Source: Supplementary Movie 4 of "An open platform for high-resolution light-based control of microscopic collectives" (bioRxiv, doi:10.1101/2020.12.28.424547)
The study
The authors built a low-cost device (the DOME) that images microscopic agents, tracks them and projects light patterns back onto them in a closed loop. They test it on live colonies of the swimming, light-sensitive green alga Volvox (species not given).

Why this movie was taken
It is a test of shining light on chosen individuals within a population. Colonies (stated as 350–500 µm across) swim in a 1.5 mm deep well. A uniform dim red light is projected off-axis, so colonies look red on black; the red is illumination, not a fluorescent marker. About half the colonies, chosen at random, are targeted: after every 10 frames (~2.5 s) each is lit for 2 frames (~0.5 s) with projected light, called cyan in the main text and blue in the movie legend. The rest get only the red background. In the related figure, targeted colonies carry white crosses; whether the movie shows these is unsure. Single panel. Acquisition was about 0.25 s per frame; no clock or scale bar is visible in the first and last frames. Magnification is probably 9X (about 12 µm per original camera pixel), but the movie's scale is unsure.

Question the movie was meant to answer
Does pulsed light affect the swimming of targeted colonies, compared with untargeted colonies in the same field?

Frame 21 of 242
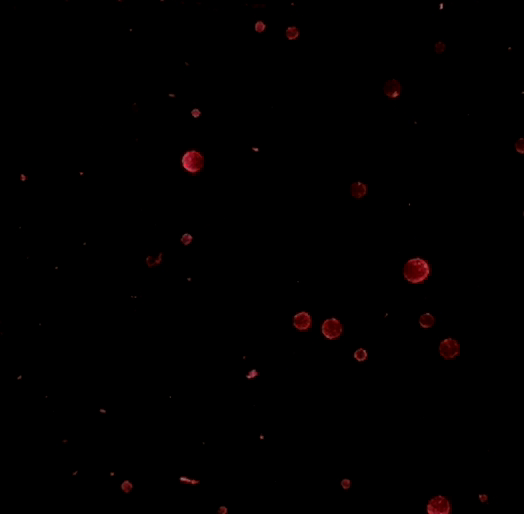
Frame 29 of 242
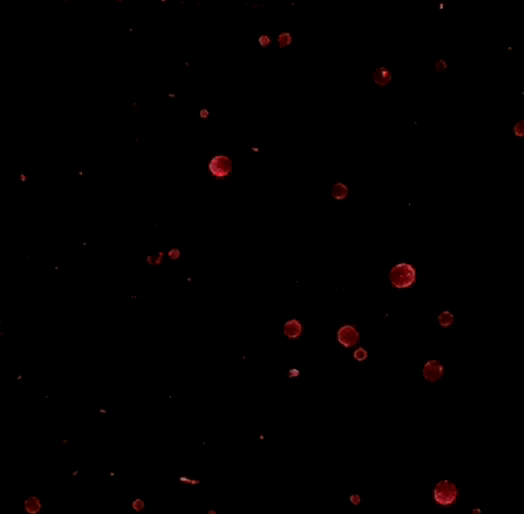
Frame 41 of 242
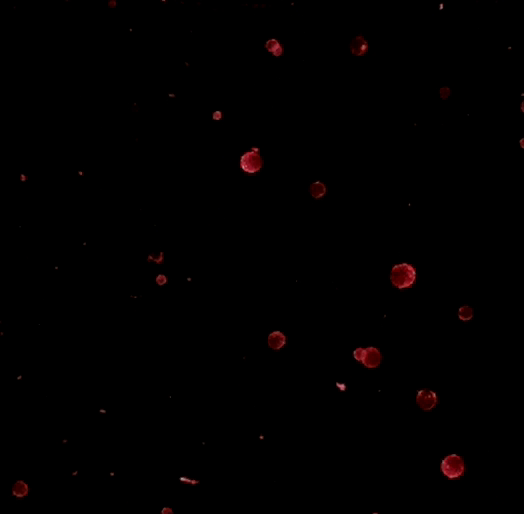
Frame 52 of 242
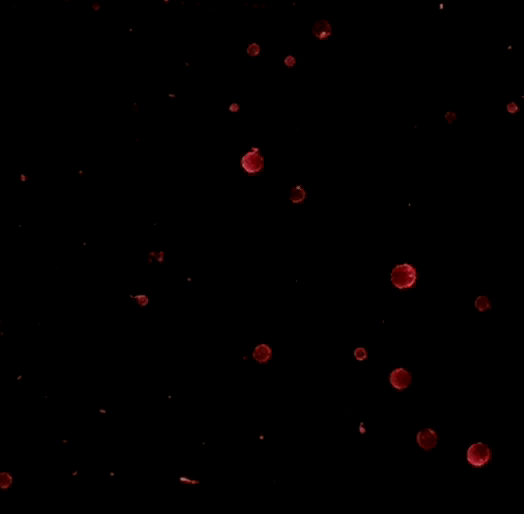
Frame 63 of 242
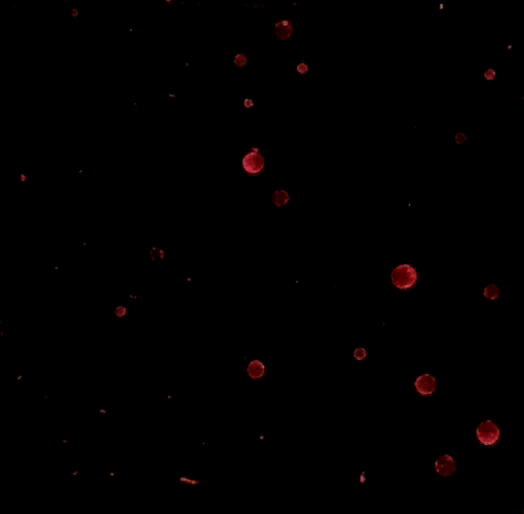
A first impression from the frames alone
Long stops in targeted colonies often begin at or near a pulse, so targeted colonies build up as parked ones. Seen: three long stops begin around a pulse on a lit colony. These are the largest (moving in frame 21, then parked to about 235), the lower-centre one (from about 101-110, about 22 s) and the right-edge one (swims up to about 145, then parked to the end). The particle-bound colony reaches its particle at about frame 33, just before a pulse. By frame 191 five of eight lit colonies are parked. Established: Volvox is denser than water and bottom-heavy, so a colony losing thrust can sink and right itself. Inference: a half-second brake might let a colony settle, tilt upright or touch a surface and become trapped, so a short photoresponse would give a stop tens of seconds long. Alternatives: tracking loses moving targets more easily than still ones, which would enrich lit colonies for parked ones, and at least two unlit colonies on the right also park. With so few cases this is a hypothesis.

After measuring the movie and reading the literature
Four lit Volvox parked as light pulsed
Swimming Volvox colonies usually recover about one second after a half-second light pulse, but four lit colonies in this movie stopped at a pulse and stayed put for 19 to 52 seconds; whether the pulse caused this, and what held them, is untested.

Untested first: there is no side view, no randomised pulse timing and no adhesion assay, so cause and mechanism are open. The one rate test that could be run, 4 of 94 lit against 3 of 169 unlit moving intervals, is not significant (p=0.25).

Volvox brakes when light comes on. Lit swimmers fall to about half speed at a pulse and recover in about 1 s, while unlit swimmers in the same frames do not slow. Four lit colonies did not recover. Their stops begin within one frame of a pulse and last 19-52 s. The largest colony is the best case: it recovered from its previous pulse, then stopped completely at the next. Only two of the four are clean, because one hit a fixed particle and one was already slowing at the frame edge. Three unlit colonies also park, more gradually and none within one frame of a pulse. Four of four has a chance of 0.0055, 0.043 or 0.089 depending on how much recovery time may absorb a stop.

Some parked colonies stop turning. Correlation shows this in one lit and two unlit colonies; it cannot decide for the two largest, and a colony parked from the start keeps changing. Contact with a surface is therefore an inference. Tilting upright and sinking are neither seen nor excluded.

The build-up claim is weak. Parked occupancy is 40% lit and 12% unlit, but nearly a third of the lit total is one colony still before the first pulse. Moving lit colonies lose target status in 11 of 86 steps, parked ones in 1 of 64, as the paper's rule of new IDs after collisions would give.

The long stop did not repeat elsewhere. Movie 2 has three stops from fast swimming, all soon after light-on, but they last 5-8 s, two have confounds, 47 of 50 moving light-ons gave none, and parked occupancy is equal in lit and unlit colonies.

The paper calls the halt temporary. Figure 2h nevertheless plots a larger slow block in pulsed colonies and a few rows that go dark near a pulse, though much of it is slow from the start. The nearest opened work reports slowing and sinking with recovery in 3-4 s. Chlamydomonas flagella adhere more under blue than red light, an untested lead. Side-view filming with randomised pulses would decide.

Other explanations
1. Chance contact or stalling, with the pulse dip drawing the apparent onset to the pulse. For: three unlit parks; one stop coincides with debris, one was already slowing; phase p is 0.043-0.089 with generous windows. Against: sharp onset in the largest colony. About 45%.
2. Tracking retention, explaining enrichment but not onset phase. Moving lit colonies lost targeting in 11 of 86 steps, parked lit in 1 of 64; Methods assign new IDs after collisions. Parked unlit colonies were switched in 2 of 22, so retention of parked status is clear only for lit ones. Likely main cause of enrichment.
3. Settling and tilting upright. For: V. rousseletii sinks about 0.45 mm in about 2 s after light-on and is bottom-heavy. Against: no size or focus change; some parked colonies do not visibly turn. Settling then sticking is not excluded.
4. Prolonged flagellar arrest without contact: would also stop turning; not testable. About 10-15%.
5. Blue-light flagellar adhesion: Chlamydomonas adheres more under blue than red, matching the red background and cyan pulse. Against: most pulses cause no sticking and unlit colonies park. About 10%.
6. Imaging artefact: rejected; unlit colonies keep moving in the same frames, fits used unlit frames, no repeated frames.

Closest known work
Nearest, opened in passages: PMC2920248 (Ueki 2010). Same: prompt slowing of Volvox at light-on, with sinking. Differs: recovery in 3-4 s, and no lasting parking in the passages read. Left as new: four stops of 19-52 s starting at pulses. PMC7759384 (opened in passages): Chlamydomonas flagellar adhesion stronger under blue than red, citing Kreis 2018 (not opened); single cells, not Volvox. PMC7616094 (listing only): adaptive photoresponse of volvocine algae. PMC11009755 (listing only): later DOME device. Searches for Volvox sticking to surfaces found nothing, which is weak evidence.

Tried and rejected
Duplicate frames and lit-frame centroid bias. Depth from area, brightness and sharpness: no usable signal. Rotation by angular correlation: works for three of the colonies that park, fails to discriminate for the two largest, and the always-parked colony keeps changing. Overall parking rate: not significant. Parked occupancy under continuous light: about 8% lit and 8% unlit in Movie 2; 9% and 3% in Movie 1 with few cases, so build-up is not seen in Movie 2. Dark-to-light transition test: 0 of 31 entries in Movie 2 and 0 of 4 in Movie 1 slow over the next 8-28 frames; the Movie 2 list counts many events twice and missed the three stops. Neighbour encounters as releaser: fits the particle and right-edge colonies, not the largest or lower-centre ones. Main-movie lit fractions in a check are not used because pulses are brief. All 40 calls are spent, so nothing more could be run.

